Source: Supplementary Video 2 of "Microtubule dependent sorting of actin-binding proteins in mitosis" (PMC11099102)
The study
The authors film mitosis in Dictyostelium discoideum mutants lacking Septase (SepA-null), a serine-threonine kinase that affects the cytoskeleton. These cells become multinucleate and do not round up in mitosis but stay spread on the glass. The authors ask how proteins that act on actin are arranged relative to the microtubule system.

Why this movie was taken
It is one of the recordings of Formin B, a protein involved in actin polymerization, in a multinucleate cell, starting in mitosis. The cell expresses GFP-ForBΔDAD (green; Formin B without its auto-inhibitory domain) and RFP-α-tubulin (red; microtubules). Four panels, left to right: merge, Formin B, alpha-tubulin, bright-field. Cells were under a thin agarose sheet; fluorescence was imaged by confocal microscopy, normally shown as average projections of z-planes. The printed clock runs from 0 to 1229.76 s; the frame interval is not stated. Scale bar 10 µm.

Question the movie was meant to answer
Where is Formin B relative to the microtubules, does this change over time, and how does the cell divide?

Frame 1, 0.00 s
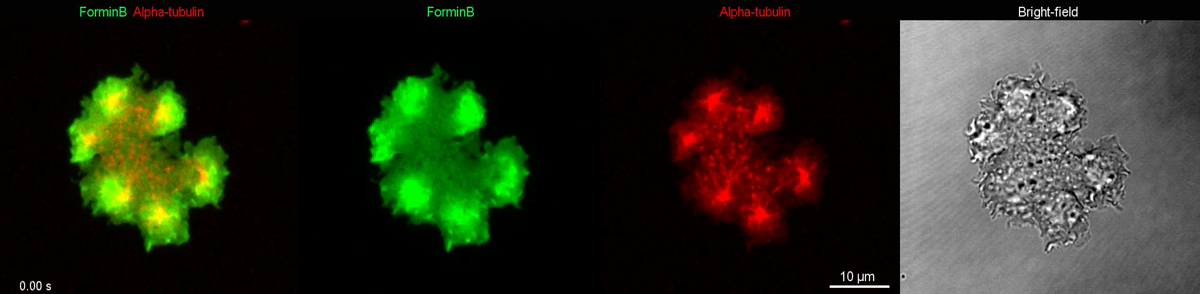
This is a single SepA-null Dictyostelium cell with several nuclei, spread flat under agarose and caught in mitosis. Each mitotic spindle has a centrosome at both poles, and these centrosomes send out astral microtubules toward the cortex. Formins nucleate and elongate unbranched actin filaments. Because this Formin B construct lacks its auto-inhibitory domain, it probably shows where the open, active form is recruited, rather than how the full-length protein is regulated. In other work on multinucleate Dictyostelium, the cortex around asters becomes polar and rich in protrusion-promoting proteins, while the cortex between them gathers myosin II and cortexillin and furrows inward. The movie tests whether Formin B follows this microtubule-based pattern, and for how long.

The cell already looks late in mitosis. Six tubulin asters sit near its periphery, which would fit three spindles with separated poles, although I cannot trace the spindles themselves. Formin B is concentrated around every aster, often extending to its outer side, and is sparse in the central cytoplasm, where tubulin appears only as scattered dots, perhaps microtubule fragments or ends. Each aster occupies a ruffled lobe, and the margin is indented between lobes, most deeply on one side. These indentations may be early furrows, but one frame cannot show that they are ingressing.

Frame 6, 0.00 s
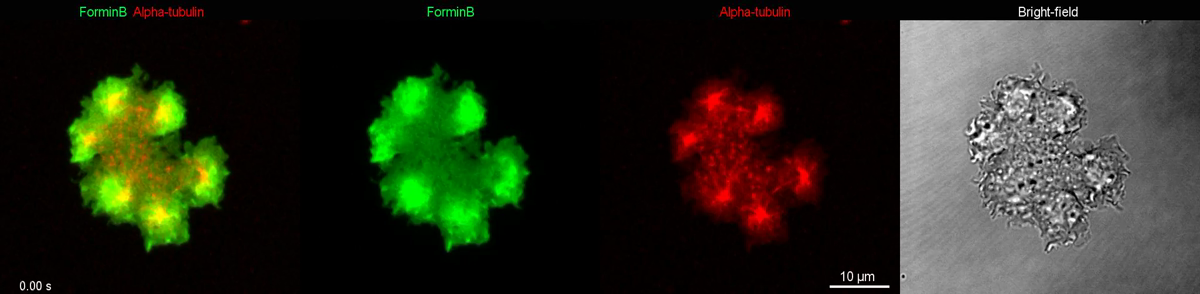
The cell has not moved on: the clock still reads 0.00 s, and the asters, Formin B and cell margin are unchanged, so this is the same moment and says nothing about whether Formin B persists at the asters or whether the indentations are ingressing.

The tubulin detail does sharpen the starting state. Each of two neighbouring centrosomes is a compact, intense focus, and one sends out a few short, tapering microtubule bundles toward the cortex and its neighbour. Fainter tubulin fills the lobes around them, probably a mix of unresolved astral microtubules and soluble tubulin. No continuous spindle fibre links these two asters, so I cannot say whether they are poles of one spindle or of different spindles. That matters because in other multinucleate Dictyostelium cells furrows also form between asters that share no spindle.

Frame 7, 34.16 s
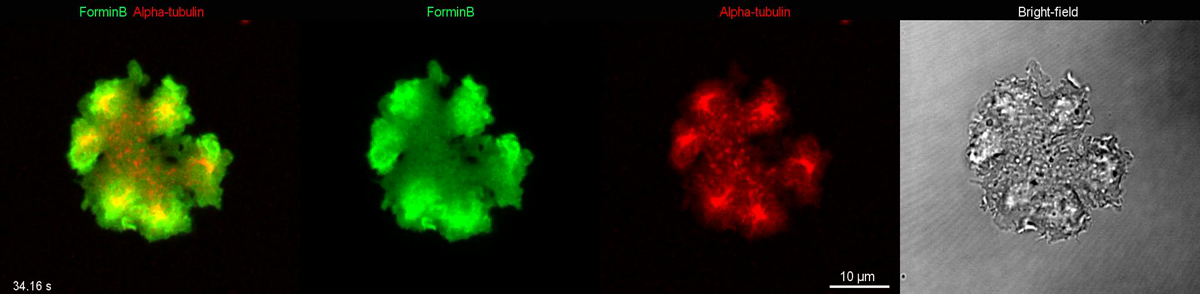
Each aster keeps its own Formin B-rich domain over these 34 s, so the association outlasts the shape of any one ruffle. Within the lobes, however, Formin B rearranges: the compact patches over several centrosomes broaden and reach the margin, and the left and right lobes now carry bright, curved edges. Ruffling actin at the polar cortex probably keeps recruiting and releasing the formin, although cell-height changes could add to the patchiness in these z-averaged images.

The borders between lobes behave differently from one another. The notch between the two upper lobes is now a clearer cleft, and the deep indentation on the right stays poor in Formin B, with dark gaps in thin cytoplasm. In contrast, the two lower lobes have spread toward each other, their Formin B zones nearly merge and the notch between them has largely filled. That one was therefore probably a gap between protrusions rather than a committed furrow. All the lobes still share a Formin B-poor centre dotted with tubulin, so nothing has separated.

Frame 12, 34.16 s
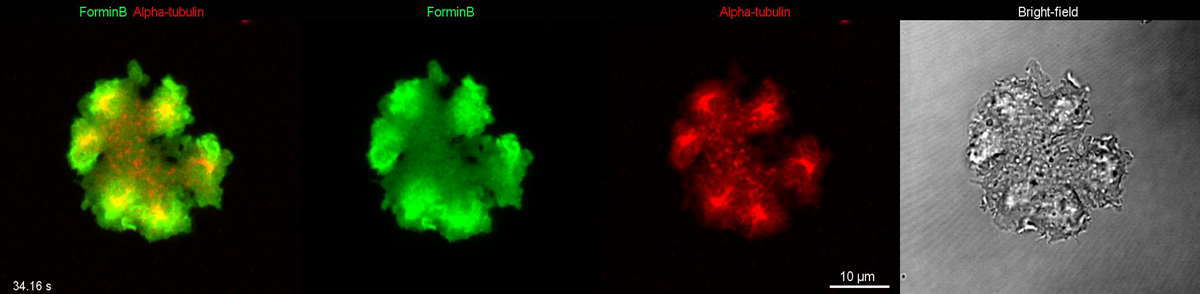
The cell has not advanced: the clock still reads 34.16 s, and the asters, Formin B domains and margin are the same, so this adds nothing about Formin B turnover or furrow ingression.

The held moment does show how differently two neighbouring asters are built. The upper one radiates short microtubules in several directions from a compact centrosome. The right one is lopsided: its brightest bundle runs from the centrosome back toward the cell interior, while only faint, curved tubulin fills the ruffled lobe around it. Formin B nevertheless occupies both lobes, including areas where tubulin is weak. Formin B therefore probably does not coat microtubules, and a cortical or actin-linked target conditioned by the aster fits better, although averaging through z could hide fine microtubules. The inward bundle could be astral or the end of a spindle, and I cannot follow it to a partner pole.

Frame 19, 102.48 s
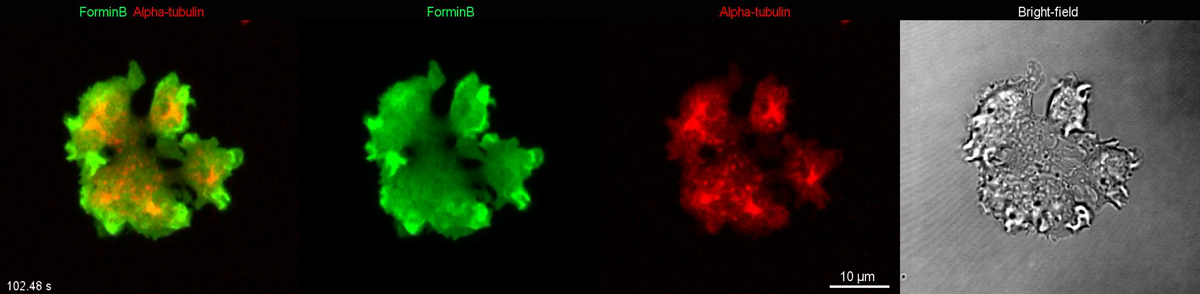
The cell is resolving its cortex into aster-containing territories joined by thinning, Formin B-poor cytoplasm. The cleft isolating the upper right lobe has deepened and widened from the margin, mostly by 68 s, leaving that lobe joined by a thin, dim bridge. Beside the right lobe, a gap enclosed by cytoplasm grows from about 1.5 to 7.5 µm² between 34 and 102 s, crossed by thin strands, and another closed gap opens between the upper left and lower asters. The cell is therefore being divided both from its edge and from within. Myosin II and cortexillin probably drive this, although neither is labelled and pulling by the lobes could also stretch these bridges.

The six asters are not walled off equally: the two upper left asters now share one Formin B domain, as the two lower ones do. Their foci stay distinct, so the cell may be heading for fewer, partly multinucleate daughters.

Within the lobes, the broad Formin B patches over the asters have faded, while marginal ruffles and pointed protrusions are enriched. Formin B thus no longer peaks at the centrosomes but remains in aster-occupied lobes, consistent with recruitment to protruding actin. Some bright spots may simply be folded membrane.

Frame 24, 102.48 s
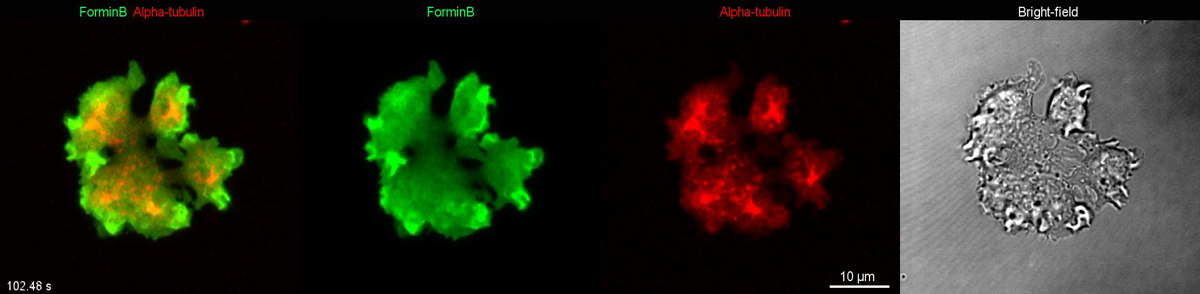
The cell has not advanced: the clock still reads 102.48 s, and the asters, clefts and Formin B are unchanged, so this says nothing more about whether the furrows go on to cut through.

The held moment does refine how the upper right lobe is joined to the rest. A bright Formin B rim runs down the side facing away from the main cell body and around the base, and the dim part is the thin cytoplasm beyond it, which has little Formin B and almost no tubulin. The aster's short, thick arms stop inside this rim. Formin B is therefore not confined to the outermost cortex but borders much of the aster's territory and drops off in the microtubule-poor bridge. The rim could be a Formin B-rich actin cortex or ruffle, though a steep or folded edge would also look brighter in a z-average.

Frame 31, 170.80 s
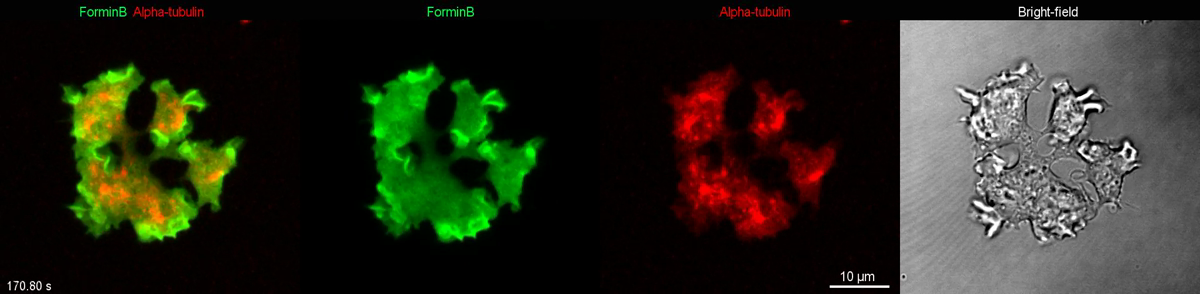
The cell is now cutting up its shared cytoplasm from inside as well as from the margin. The cleft beside the upper right lobe keeps widening along smooth, Formin B-poor sides. Around the right lobe, the slits enlarge and mostly coalesce into one large gap, about 20 µm² at 137 s and 30 µm² at 171 s, leaving thin bridges. Another gap, under 2 µm² at 102 s, expands to about 5 µm² between the upper left and lower pairs of asters while the outer rim beside it stays continuous. These gaps lack both markers and could be true perforations or extremely thin cytoplasm. In another multinucleate Dictyostelium cell, a furrow likewise opened in the aster-free centre and expanded as a ring, leaving thin bridges (PMC9016623). Myosin II-driven contraction probably helps open them here, along with traction from the lobes.

Formin B is now fairly even within the aster territories, and strongest in tall, folded ruffles. Some ruffles face the left gap and the base of the upper right lobe, so active protrusion is not restricted to the outer margin. Tubulin remains mainly within the lobes, but the upper left asters look more scattered.

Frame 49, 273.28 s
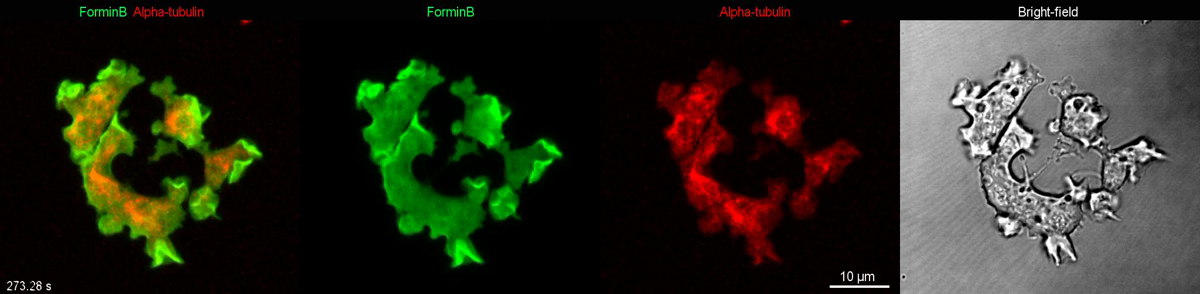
The cell is completing cytokinesis by cutting away the shared centre, leaving the pieces in a ring. By 205 s the inner gaps have largely merged and the Formin B-poor central sheet has shrunk to narrow remnants. By 239 s a dark line separates the upper right piece from a dim, triangular remnant that holds little tubulin, probably an anucleate scrap of the old bridge. A small Formin B-rich body also rounds up near the right piece. Thin strands in bright-field suggest that some connections persist.

The upper left and lower pieces become divided by a seam, first visible near the outer rim at 239 s and running their full contact by 273 s. Both are large enough to keep two asters each, supporting partly multinucleate daughters, though individual foci are now hard to resolve.

Formin B is fairly even within the pieces but bright in ruffles and along this seam, where the lower piece has extended a pointed protrusion. New borders therefore need not stay Formin B-poor: once separated, they probably resume protrusive actin assembly.

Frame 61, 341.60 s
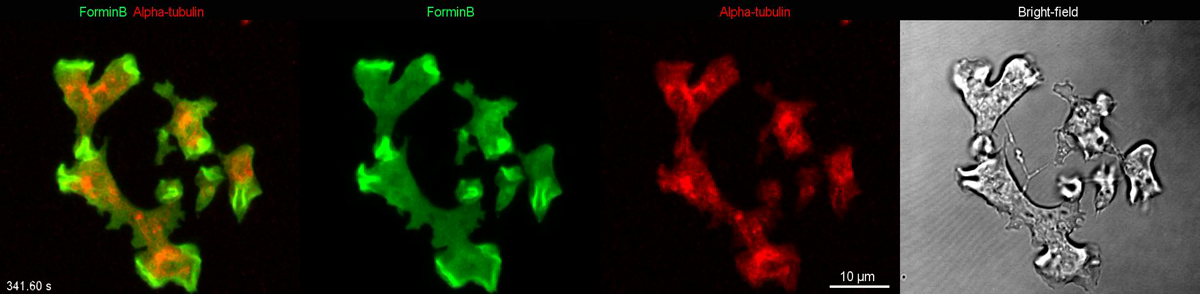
The daughters are now changing from a dividing cell into separately motile pieces that pull away from one another. Along the seam, the lower piece's pointed protrusion withdraws and the upper left piece tapers to a tail, so by 341 s they touch only around a small Formin B-rich knob. The upper left piece forks into two Formin B-edged fronts with tubulin reaching into both arms.

The lower piece spreads a broad, Formin B-rimmed front at its bottom end. A dense tubulin bundle fills the neck by 307 s, and by 341 s most of that tubulin lies in the bottom lobe. Formin B-poor cytoplasm with tubulin dots links this lobe to the tubulin-rich upper end. Opposing traction may therefore split this piece later, making my prediction of partly multinucleate daughters less secure.

At its inner tip, a small body forms a Formin B-rich cup and then rounds up, still joined to the piece by dim cytoplasm. It holds little tubulin, so local Formin B enrichment probably does not require a nearby centrosome.

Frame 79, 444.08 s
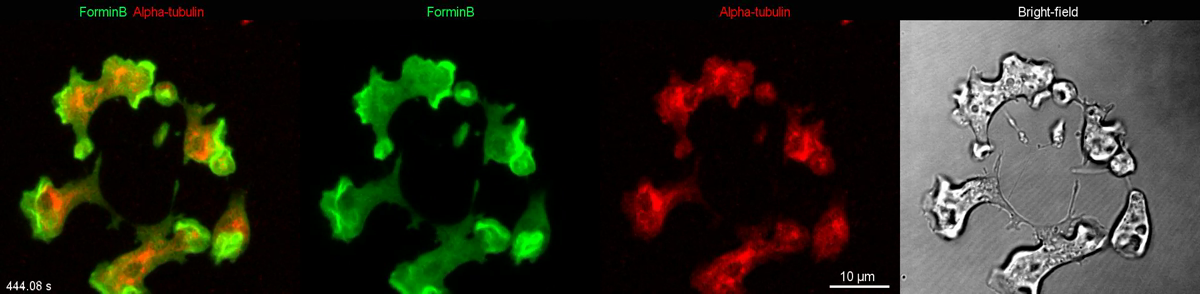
The lower piece is now splitting, as opposing traction suggested it might. Its left lobe and bottom lobe crawl apart behind Formin B-rich fronts, and the bridge between them, poor in Formin B and tubulin, narrows until by 444 s only a thin strand remains along its smooth inner arc. Each half keeps a tubulin-rich centre, probably around its own centrosome, so I no longer expect this piece to give a binucleate daughter. The bottom lobe meanwhile spreads between two Formin B-rich fronts of its own. The smooth arc suggests tension, but late furrow contraction and pulling by the lobes look alike here. The upper left piece only just touches the lower piece at 410 s and is clear of it by 444 s, yet still holds two tubulin-rich regions.

The small inner body flattens back into the lower piece by 376 s, leaving a thin retraction fibre. A tubulin-poor fragment moves toward the upper right piece with Formin B at its leading edge and then rounds up against it. The upper right piece's own thin upper lobe rounds into a ball on a stalk, with a Formin B-rich cup by 410 s. Formin B polarity thus probably needs no aster, and now marks migrating fronts, as in the right daughter.

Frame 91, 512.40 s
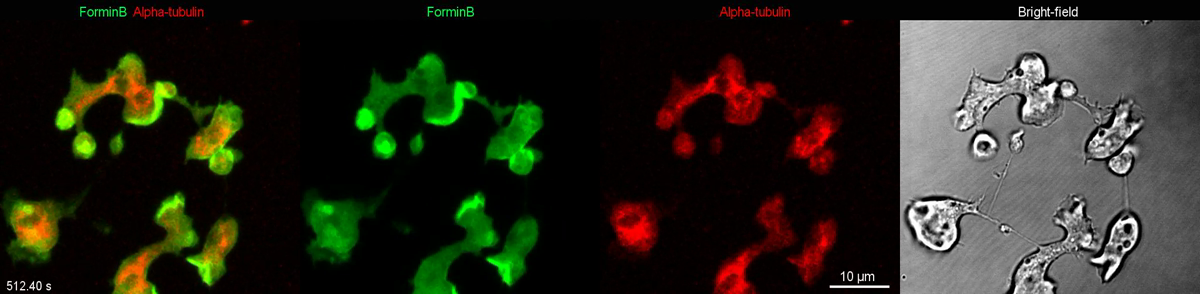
The left daughter has essentially finished separating from the lower piece. By 478 s its Formin B-poor tail ends short of the lower piece in fluorescence, and by 512 s the tail has mostly withdrawn, leaving a dim scrap and bright-field threads. Release of tension probably lets the daughter recoil and become more compact. Its marginal Formin B, still bright at 478 s, becomes largely diffuse although its tubulin-rich centre persists, so a microtubule centre does not by itself maintain a Formin B front.

Elsewhere, fronts turn into the vacated middle. The upper left piece builds a broad Formin B crescent on its formerly smooth inner edge, beside a tubulin ring around a dark area, probably a nucleus, so former furrow cortex can become protrusive. One end of the crescent meets the rounded ball still stalked to the upper right piece. The lower piece's right-hand front swings inward as well. The upper left piece stays undivided, with tubulin running through its arched bridge. A bud on its inner tail rounds up on a thin stalk that still connects it at 512 s, with Formin B enriched inside; whether it holds a nucleus cannot be seen.

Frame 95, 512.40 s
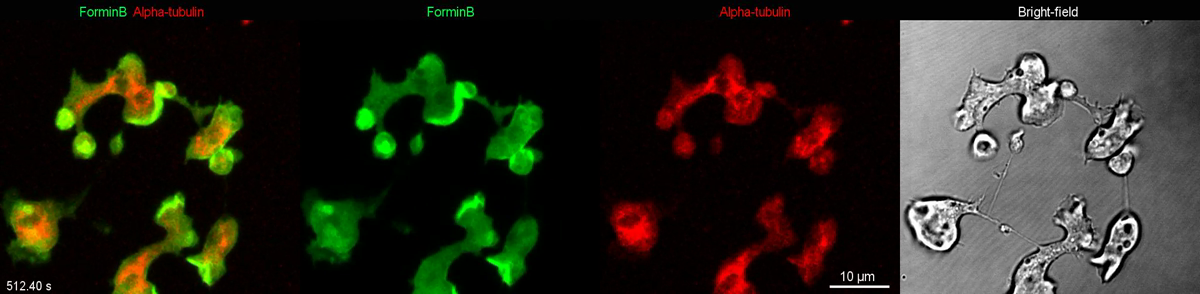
The cells have not advanced: the clock still reads 512.40 s and their outlines and markers are unchanged, so this adds nothing about whether the upper left piece will divide or the last threads will break.

The held moment does show how the right daughter is polarized. Its tubulin is densest in a central focus, probably around the centrosome, while Formin B is concentrated in the pointed protrusion and ruffle at its lower end and stays weak at the rounded opposite end. A thin tether, clearest in bright-field, runs from that weak end to the round fragment beside the upper right piece, which fits a retraction fibre or cytokinetic remnant at the cell's rear. That fragment has a Formin B-rich edge and some central tubulin but no clear aster. I called it tubulin-poor, but it is not tubulin-free, and the signal may be soluble tubulin or microtubule pieces.

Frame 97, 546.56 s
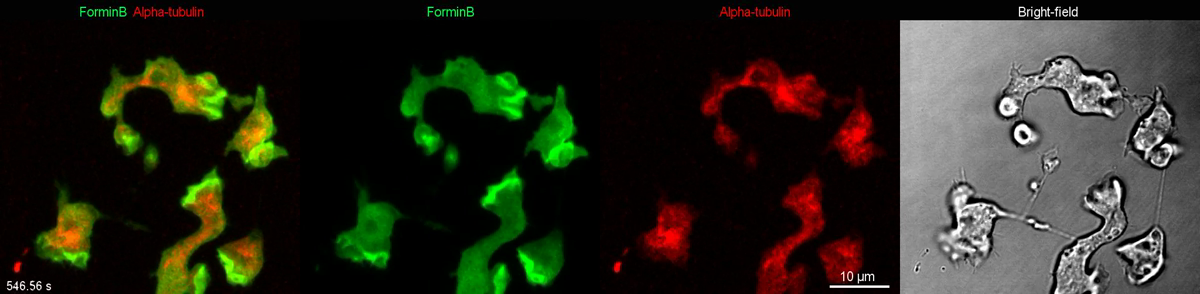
The daughters are now behaving as separate crawling cells that choose and rechoose their fronts, at a time when division is largely over. The upper left piece drops the Formin B crescent on its inner edge, which becomes smooth again, and concentrates Formin B in folded, finger-like ruffles at its right end, with dense tubulin just behind. The rounded ball once stalked to the upper right piece now sits against this end, with only a dim scrap left toward that piece, so the former lobe has probably been cut off. The left daughter regains a Formin B-rich ruffled margin, mostly opposite its tether. The right daughter flattens behind a broad Formin B front, with its rear tapering into its own tether. Formin B probably follows newly protruding actin within tens of seconds. The shared shift across the field is probably a stage move, not migration.

Tubulin now reaches close behind the lower piece's crescent, so microtubules may follow a front as well as guide it. The upper left piece is still undivided, and its tail bud remains joined by a thin strand.

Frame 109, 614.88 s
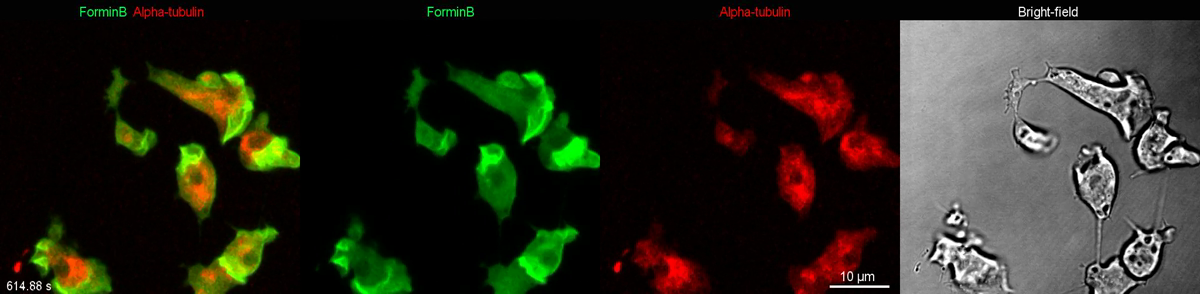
The lower piece now completes its split by traction-assisted abscission, except for a last tether. Its upper end crawls inward behind a Formin B-rich front while its neck thins, and by 615 s it is a separate-looking, spindle-shaped cell joined toward the bottom lobe only by a bright-field thread. Tubulin surrounds a single dark, probably nuclear area, supporting a mononucleate daughter. The bottom lobe keeps a tubulin focus but shows no comparable dark area, and with the left daughter it makes three bodies from a piece that showed only two asters, so one body may lack its own nucleus or an aster went unresolved.

The upper left piece behaves differently. It gathers most of its tubulin into its right-hand body behind a Formin B-rich front, while its arched bridge and left arm thin into a tail and a weakly tubulin-positive scrap, still threaded to the bud. It is therefore probably shedding this tail. The main body may still hold more than one nucleus, though I cannot count them. The bud contains central tubulin.

The upper right piece withdraws its upper lobe, and its tubulin ring now abuts the Formin B-rich fragment. Whether the two have fused is unclear. Formin B thus still favours fronts over perinuclear microtubules.

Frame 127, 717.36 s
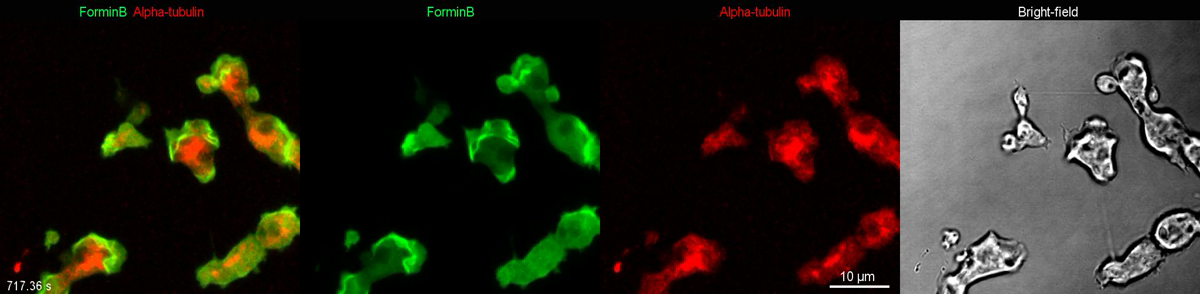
The upper left piece, having shed its tail, is now dividing. It pulls in the remaining tail by 649 s, leaving only a fine bright-field thread to the scrap, and builds Formin B-rich ruffles at two opposite ends. By 683 s a waist forms between them, and by 717 s it is a thin neck, poor in Formin B and now also in tubulin. Both bodies keep dense tubulin; the lower one surrounds a dark, probably nuclear area. Two opposed fronts suggest traction-powered fission, though a late furrow with myosin II could contribute.

The central cell moves away from the bottom lobe but is not fully severed: a fine bright-field thread persists at 683 and 717 s, ending on a Formin B-positive spike of the bottom lobe. Its front fades to diffuse Formin B, then returns as broad folded ruffles with tubulin close behind, while a smaller Formin B edge marks the opposite end.

Formin B brightens where the lower body meets the upper right piece, but fades at the contact between the bottom lobe and right daughter, so contact alone does not hold it.

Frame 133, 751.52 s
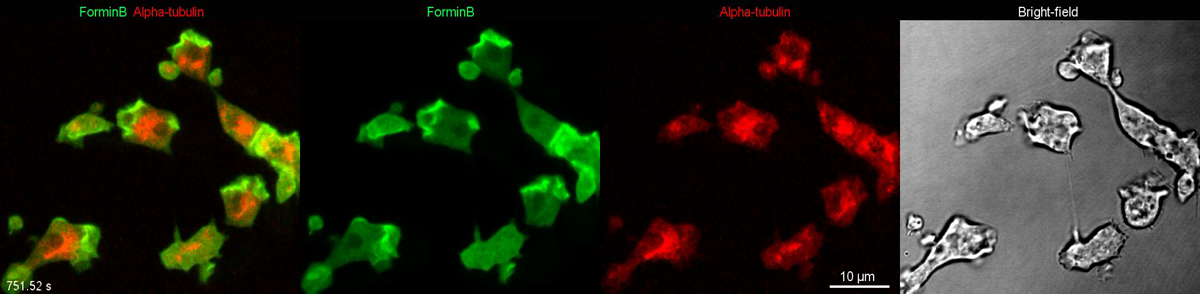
The lower piece's descendants stay tethered: the fine bright-field thread still links the central cell to a Formin B-positive spike on the bottom lobe, probably a last bridge too thin to show reliably in fluorescence. The two upper bodies are further along in fission, as the neck between them is now a narrow thread without detectable tubulin and the lower body tapers toward it, which fits traction drawing it out, perhaps helped by a late furrow.

The bottom lobe and right daughter, recently touching, have come apart. The right daughter carries a Formin B-rich ruffle at its upper end, with a tubulin bundle behind it beside a dark, probably nuclear area, while the bottom lobe's Formin B stays mostly diffuse. The central cell's broad ruffles shrink to corner patches and its smaller opposite front fades, yet its tubulin-rich centre persists. Formin B therefore still probably tracks brief protrusions. It remains high where the lower body meets the upper right piece, perhaps an overlapping ruffle.

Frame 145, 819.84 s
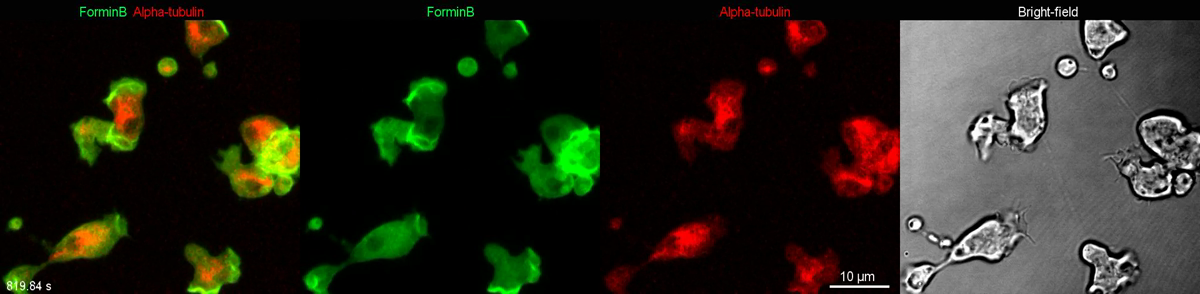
The two upper bodies nearly complete their fission by crawling apart. By 786 s the neck has given way in fluorescence, and the topmost body advances behind a Formin B-rich front, leaving two rounded, stationary fragments behind; the larger is the ball that came from the upper right piece's lobe. Its partner retracts and rounds up against the upper right piece. By 820 s the bright-field thread from this partner runs past the smaller fragment in line with the topmost body, so it is probably the last tether between the two daughters. Traction probably did much of the severing, although myosin II is not visible here.

The right daughter moves toward this cluster behind cup-like Formin B ruffles, trailing retraction fibres. By 820 s it has met the cluster, its ruffles have faded and it extends a spiky lobe with only moderate Formin B, so not every protrusion is strongly enriched. The central cell builds opposing Formin B fronts, with perinuclear tubulin between them, and the bud shed by the upper left piece has crawled up against it.

The left daughter's tail narrows to a thin neck ending in a bulb with little tubulin. It may be shedding cytoplasm, but the bulb could also be a neighbouring cell.

